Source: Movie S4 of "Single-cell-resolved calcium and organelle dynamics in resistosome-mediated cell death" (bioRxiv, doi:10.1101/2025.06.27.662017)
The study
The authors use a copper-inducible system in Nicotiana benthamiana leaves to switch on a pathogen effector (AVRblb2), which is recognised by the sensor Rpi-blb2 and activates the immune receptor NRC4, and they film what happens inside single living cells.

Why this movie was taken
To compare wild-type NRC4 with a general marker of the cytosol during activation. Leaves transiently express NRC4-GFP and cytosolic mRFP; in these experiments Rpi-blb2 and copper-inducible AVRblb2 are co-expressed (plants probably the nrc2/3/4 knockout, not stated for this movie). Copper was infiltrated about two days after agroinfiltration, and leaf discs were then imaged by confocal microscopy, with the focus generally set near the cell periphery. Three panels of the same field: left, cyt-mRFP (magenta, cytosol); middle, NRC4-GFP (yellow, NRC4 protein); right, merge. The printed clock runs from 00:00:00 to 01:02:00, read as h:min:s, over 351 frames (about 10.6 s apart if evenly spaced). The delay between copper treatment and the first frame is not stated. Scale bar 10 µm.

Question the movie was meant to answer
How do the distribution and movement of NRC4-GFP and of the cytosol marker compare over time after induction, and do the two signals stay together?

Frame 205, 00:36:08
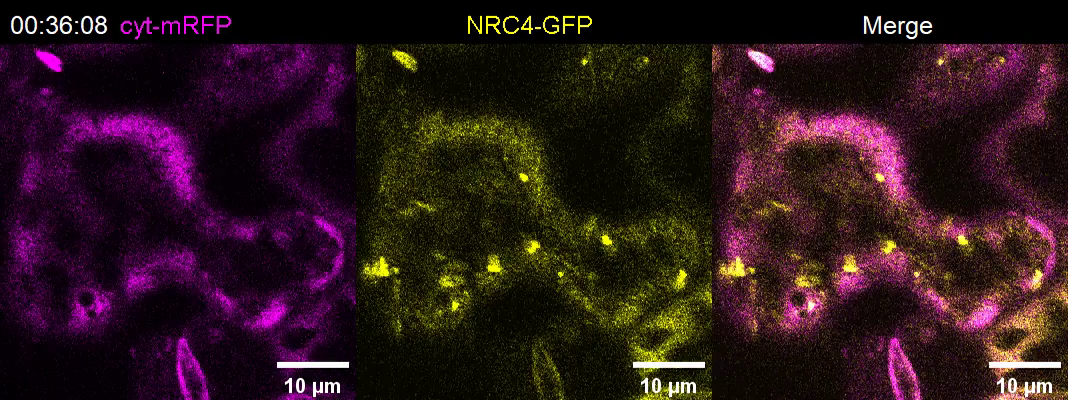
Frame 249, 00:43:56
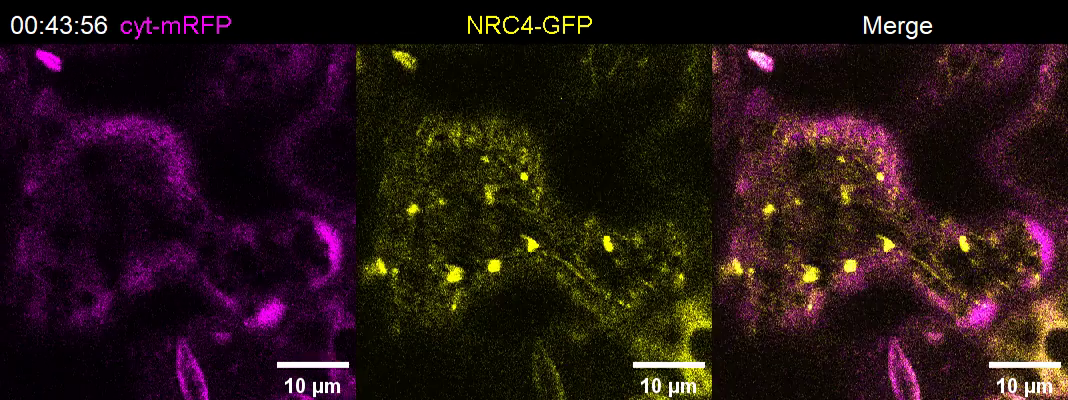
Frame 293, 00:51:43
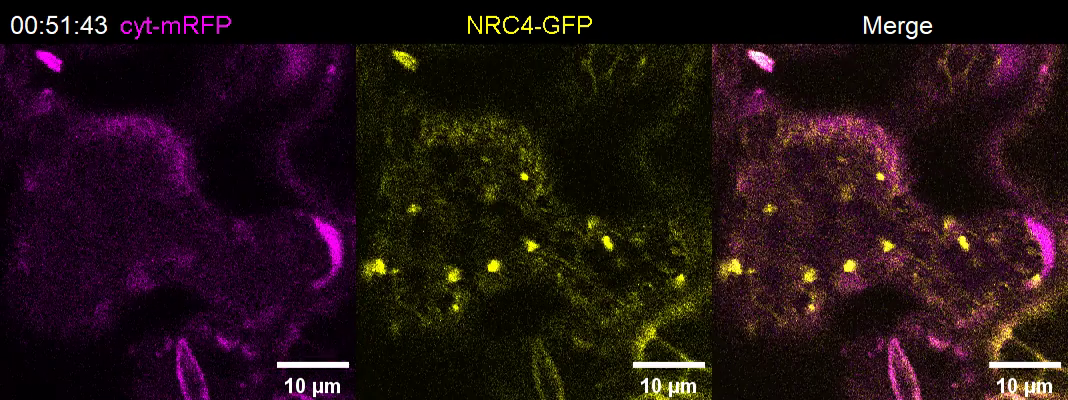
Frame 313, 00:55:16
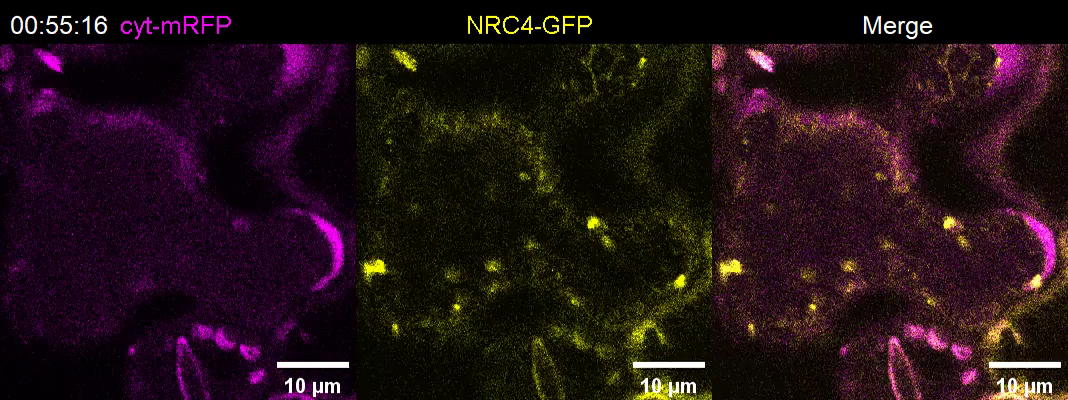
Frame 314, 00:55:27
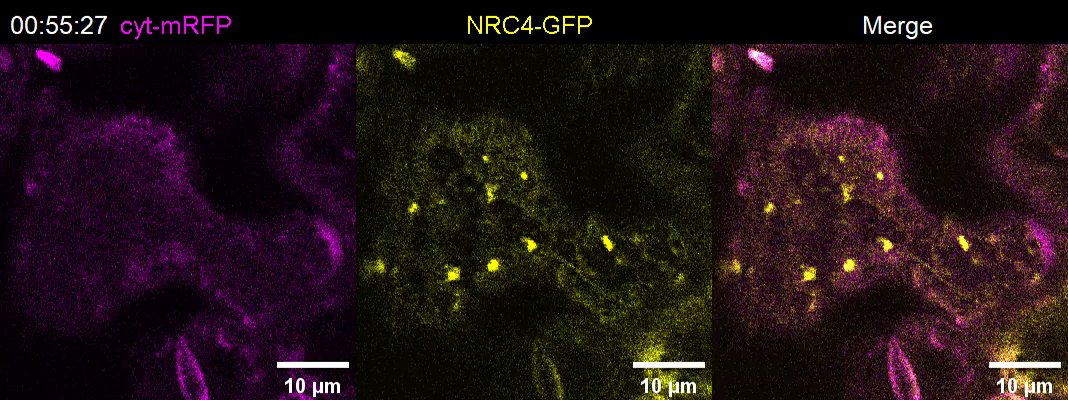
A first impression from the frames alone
NRC4 marks long, thin, straight lines that persist in place and mostly lack cytosolic mRFP. Seen: from about 35:15 one or two nearly parallel lines run from the bright neck cluster into the lobe. They fade and return in the same positions through focus changes and remain traceable after mRFP spreads through the interior. Lines with little mRFP are hard to explain as cytosolic strands. Inference: NRC4 may decorate a cortical scaffold (microtubules, stabilised actin, ER-plasma membrane contacts) or membrane folds. Established: resistosomes are usually described as plasma-membrane puncta, so filament-like decoration is not explained by the background. One line partly carries mRFP near the neck, which favours a fold for that one.

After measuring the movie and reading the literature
Immune receptor forms fixed lines during cell death
When the plant immune receptor NRC4 switches on, it abruptly settles into thin, fixed lines that lack the cytosol marker; the paper already reports these lines and says they arise where microtubules had been, which the one microtubule movie measured here supports in part.

Stated first: nothing in this movie can show what the lines lie on. It carries no scaffold or membrane marker, and the decisive drug and co-marker tests cannot be run on existing footage.

The lines themselves are real. In the single central cell, NRC4-GFP is diffuse along their paths for half an hour. Around frames 198-203, three of three traced segments appear within a few frames of each other, reach about twice the flanking signal, and stay in place through repeated focus changes. The longest runs about 9 µm from the neck cluster and continues for 6 µm. Along it, cytosolic mRFP forms no ridge. The field does not drift and few line pixels saturate. Some details differ from the first reading: the lines bend gently, the shorter one has slight mRFP and is gone by the end, and the continuation segment held a weak ridge in both channels just before onset.

This is already published. The preprint reports that NRC4 abruptly forms puncta with immobile filament-like structures, shows them in Fig. 2B and Fig. S3A, and uses this movie at 37:12 in Fig. S3E. I saw lines in three of four other wild-type movies (S3, S11, S13); the fourth, S16, mainly shows rings and a network. The one NRC4-3A movie had almost none, but its coarser sampling makes that comparison weak.

Of the scaffolds proposed, microtubules have the best support, and the paper says so too. In the one cell I could test, in Movie S13, the former microtubule pattern matches NRC4 weakly before activation and about twice as well, up to 0.45 against a displaced maximum of 0.08, as the marker disappears. NRC4 excess on the tracks rises from 5.8 to 28.3 grey levels while the marker's falls from 62.5 to 2.0. Against this, 44% of the strongest NRC4 ridge is off former tracks, the match fades to 0.14 within minutes, and NRC4 agrees even better with residual red signal. In Fig. 5C another such cell shows mostly puncta and network.

Actin is less likely but not excluded: three of four comparisons with its earlier pattern fall within the displaced controls and one exceeds them. A membrane fold is unlikely as sole cause, since a membrane dye is only 1.3-fold brighter where NRC4 is 5.8-fold brighter and was so beforehand, although the two patterns do coincide.

For this movie, then, the observation is confirmed, the microtubule reading is inferred from another cell, and the finding belongs to the authors. What I add is measurement only.

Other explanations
Cytosolic strand: not tenable for L1 after onset (mRFP contrast about 0, no movement), <3%. The shared weak ridge on L1ext just before onset leaves open that a strand helped place that segment.
Bleed-through, drift or display artefact in S4: rejected, <2%.
Actin, remnant or template: about 15%. For: LifeAct after collapse overlaps NRC4 (0.41 and 0.23), and in the right lobe LifeAct of f1-40 exceeds its displaced null (0.16 vs max 0.12). Against: the other three of four pre-collapse comparisons fall within the null (0.22 vs 0.23, 0.28 vs 0.30, 0.20 vs 0.21), and LifeAct largely disperses as lines appear. Those nulls contain few, broad structures, so the test is weak.
Membrane fold or membrane domain: about 10%. Against a fold: in S16 FM4-64 is only 1.31x brighter on the NRC4 network (NRC4 5.8x), and was 1.28x at the same pixels before. For some membrane link: FM4-64 and NRC4 ridges do coincide (r = 0.49, displaced max 0.09). Bleed-through was not separated, and S16 has few long lines.
ER or ER-plasma membrane contacts: about 5%; not tested by me. The paper reports ER fragmentation at puncta onset.
NRC4 self-polymer needing no template: about 10%; would suit the ridges off former microtubules.

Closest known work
Nearest: the source preprint 10.1101/2025.06.27.662017 (opened). Same finding, same movie, and the microtubule match. Left as new: only the numbers (no mRFP ridge per line; overlap with a displaced control in one cell).
PMC9975940 (opened at 'filament', 'puncta', 'microtubule'): activated NRC2-EEE forms plasma-membrane puncta; no NRC filaments in the passages returned.
PMC10410763 (opened likewise): NRG1.1 puncta at the plasma membrane, and reviews NRC4 puncta at the extrahaustorial and plasma membranes; no filaments in the passages returned.
PMC9975942, PMC11338831, PMC11524475 (not opened; abstracts): NRC oligomers, structural or biochemical.
No paper on NLR filaments following microtubules appeared in my searches.

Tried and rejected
Cytosolic strand, saturation, drift and repeated frames.
First S13 correlation without drift correction gave 0.26; redone allowing shifts, the null given the same search. The pre-activation match (0.36 on the 18-frame average) could be weak bleed-through, so the contrast exchange and partial correlation were used.
First S11 actin test discarded: the mask included dark background and other cells (shifted maxima 0.6-0.8). Regional redo weak and mixed.
Automatic elongated-object counts are noisy in S4 and S3 (3 to 10; 1 to 5), since outlines are counted even before activation; support only.
Dropped on review: the claim that 3A's lack of lines points to the N-terminus, and that the microtubule match outlives microtubules stably (it fades within minutes).
Scripts failed for a missing module and memory.

